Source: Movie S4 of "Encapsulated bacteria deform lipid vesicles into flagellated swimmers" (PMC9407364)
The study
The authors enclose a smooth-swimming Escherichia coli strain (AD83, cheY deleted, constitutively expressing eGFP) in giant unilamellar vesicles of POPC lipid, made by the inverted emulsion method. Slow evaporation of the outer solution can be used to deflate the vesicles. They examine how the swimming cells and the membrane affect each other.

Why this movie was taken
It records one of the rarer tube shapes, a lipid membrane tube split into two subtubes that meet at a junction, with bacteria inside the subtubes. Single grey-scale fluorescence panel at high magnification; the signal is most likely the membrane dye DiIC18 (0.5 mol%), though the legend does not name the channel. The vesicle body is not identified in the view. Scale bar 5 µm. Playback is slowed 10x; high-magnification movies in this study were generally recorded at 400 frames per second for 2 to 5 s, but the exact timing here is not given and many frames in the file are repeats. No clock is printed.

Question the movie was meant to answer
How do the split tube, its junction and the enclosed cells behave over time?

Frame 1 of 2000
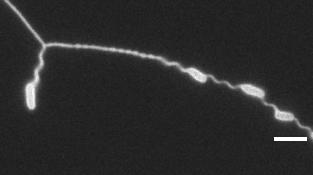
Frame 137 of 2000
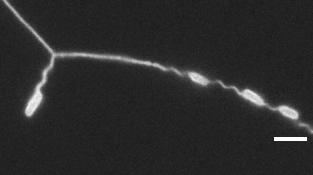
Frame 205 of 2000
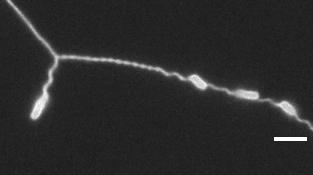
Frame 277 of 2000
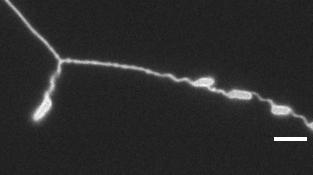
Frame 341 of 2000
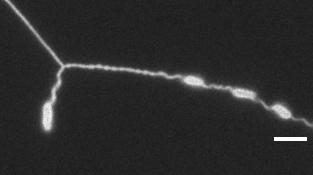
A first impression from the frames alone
The short branch keeps a fixed length, as if its cell were locked to the junction. Seen: junction to far pole measures about 9.9 µm in frames 1, 137, 286, 1312, 1711 and 1997, varying by only a few per cent, while the junction travels about 20 µm. Long-branch cells meanwhile slide by micrometres both ways along their tube. Established: the force to hold a long fluid membrane tube is nearly independent of its length, so constant thrust against constant tension sets no preferred length. A fixed length therefore needs a length-dependent restoring force. Inference: the roughly 6 µm tube behind the body may match the bundle, with the bundle's end held at the junction or losing grip on the membrane if it is pulled through. The membrane waves do reach the junction. Very high drag on the cell inside its tube could also freeze the length, but the mobile long-branch cells argue against that.

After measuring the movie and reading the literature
A sliding branch stops at the flagella's length
In one forked membrane tube (1 of 1 seen) the fork came about 10 µm closer to the cells of one arm while the other arm kept its length to about 1%, and that arm is about as long as a cell's flagella bundle, as if the fork cannot slide past it, though the cause is untested.

A lipid tube pulled out by swimming E. coli has split at a Y-shaped fork. One arm is long and holds several cells; the other is short and holds one. The first reader noticed that the short arm keeps its length and proposed that its flagella bundle sets it. The decisive tests (labelled flagella, more forks, a fork reaching the next bundle) cannot be run here: this is one arm in one movie.

The observation is confirmed. Over 500 of 500 decoded frames the fork-to-far-pole distance is 10.11 ± 0.11 µm, with quarter-second medians of 9.98-10.20 µm and no trend. Meanwhile the fork's distance to the first cell of the long arm falls from 21.2 to 10.9 µm, with one rebound of about 1.6 µm. Insensitivity of the measurement, drift and repeated frames are therefore excluded. One part needs softening: between cells 1 and 2 of the long arm the spacing varies by only about 1.5 µm, so cells are less free than the first reader suggested.

The new evidence is where the helical wave ends. The authors show that this wave is the membrane wrapped on the bundle. In the short arm it runs to within about 1 µm of the fork, where parent and long tubes are already at the noise floor; nearer than 0.8 µm the three cannot be separated. On the long arm the only measurable bundle (1 of 3 visible cells) fades out 5-6 µm behind its body, unchanged while the fork approaches. The short arm's tube is about 5.4 µm. The fork sits where a bundle of that length would end, to about 1 µm.

My reading, untested as a cause, is a bundle-length stop or lock: tension merges empty tube and the stiff bundle halts it. Fork angles give the short arm 0.84 of the parent's apparent tension, the right sign, but the bundle-free long arm also gives 0.94, so systematic error is not negligible. Also against a simple one-sided stop, the short arm did not lengthen in the rebound; a lock, or a cell, bundle and membrane frozen together by drag, explains that as well. I put a stop or lock at about 55% and drag at 25%.

The paper reports sliding junctions without length, asymmetry or cause. Fig. 5B seems to show the same object; no other movie showed a fork. Searches found no bundle-stopped fork, but the classic tether-coalescence papers were out of reach. A longer recording, in which the fork nears the long arm's first bundle, would decide.

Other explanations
(a) High drag freezes cell, bundle and membrane as one composite for 5 s at an arbitrary length (about 25%). For: tight wrapping, only 5 s, no lengthening in the rebound, fairly steady spacing of neighbours. Against: cells 1 and 2 change spacing by about 1.5 µm within about 1 s, the junction moves at about 2 µm/s along empty tube, and the frozen length would match the sibling's wave length by chance (one match).
(b) Dynamic balance of thrust and tension without contact (about 12%). For: possible if thrust falls when the bundle enters the parent tube, which is again set by bundle length. Against: constant thrust against length-independent tension has no preferred length.
(c) The arm rides passively on a sliding fork with no pull towards merging (about 6%; overlaps a). The vesicle is out of view, so membrane flow could not be followed.
(d) Artefact (<2%): drift cancels in relative distances, no repeated decoded frames, the arm stays in focus, and the same frames show the long arm changing by 10 µm.

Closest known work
Nearest, PMC9407364 (source paper, opened): same movie, junction sliding and tube-bundle coupling reported. Left as new: the short arm's constant length while the other arm halves, and its match to bundle length (n = 1).
PMC6334941 (opened, passages): theory of solid particles in narrow membrane tubes, with reduced but finite mobility; bears on the drag rival; no bundle or junction.
PMC8355327 (opened, passages): ER three-way junctions; 120° expected for equal tensions; tubule lengths fairly constant over 10 s, so short-term constancy is not unusual in itself; no internal rod.
PMC3211838 (listing only): mechanics of lipid nanotube junctions.
PMC12709404 (listing only): simulated vesicles shaped by internal active filaments; no sliding fork in the abstract shown.
Tether coalescence and nanotube Y-junction zippers are recalled from memory; searches did not return that work, so it is a lead, not a test.

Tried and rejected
The first junction finder biased the junction down the short arm and gave wrong angles; replaced by the fit in a check. Trackers of long-arm bodies failed or jumped, so the J-c1, c1-c2 and c1-wave numbers of a check were discarded for a check. Frequency analysis of basal tube tilt and body wobble at 100 Hz sampling gave no clear peak; no rotation rate is claimed. 'Grip loss' could not be tested. Measurements against or neutral to my reading: no lengthening in the rebound; long/parent tension also below 1; wave unresolved within 0.8 µm of the fork; neighbour spacing fairly steady.

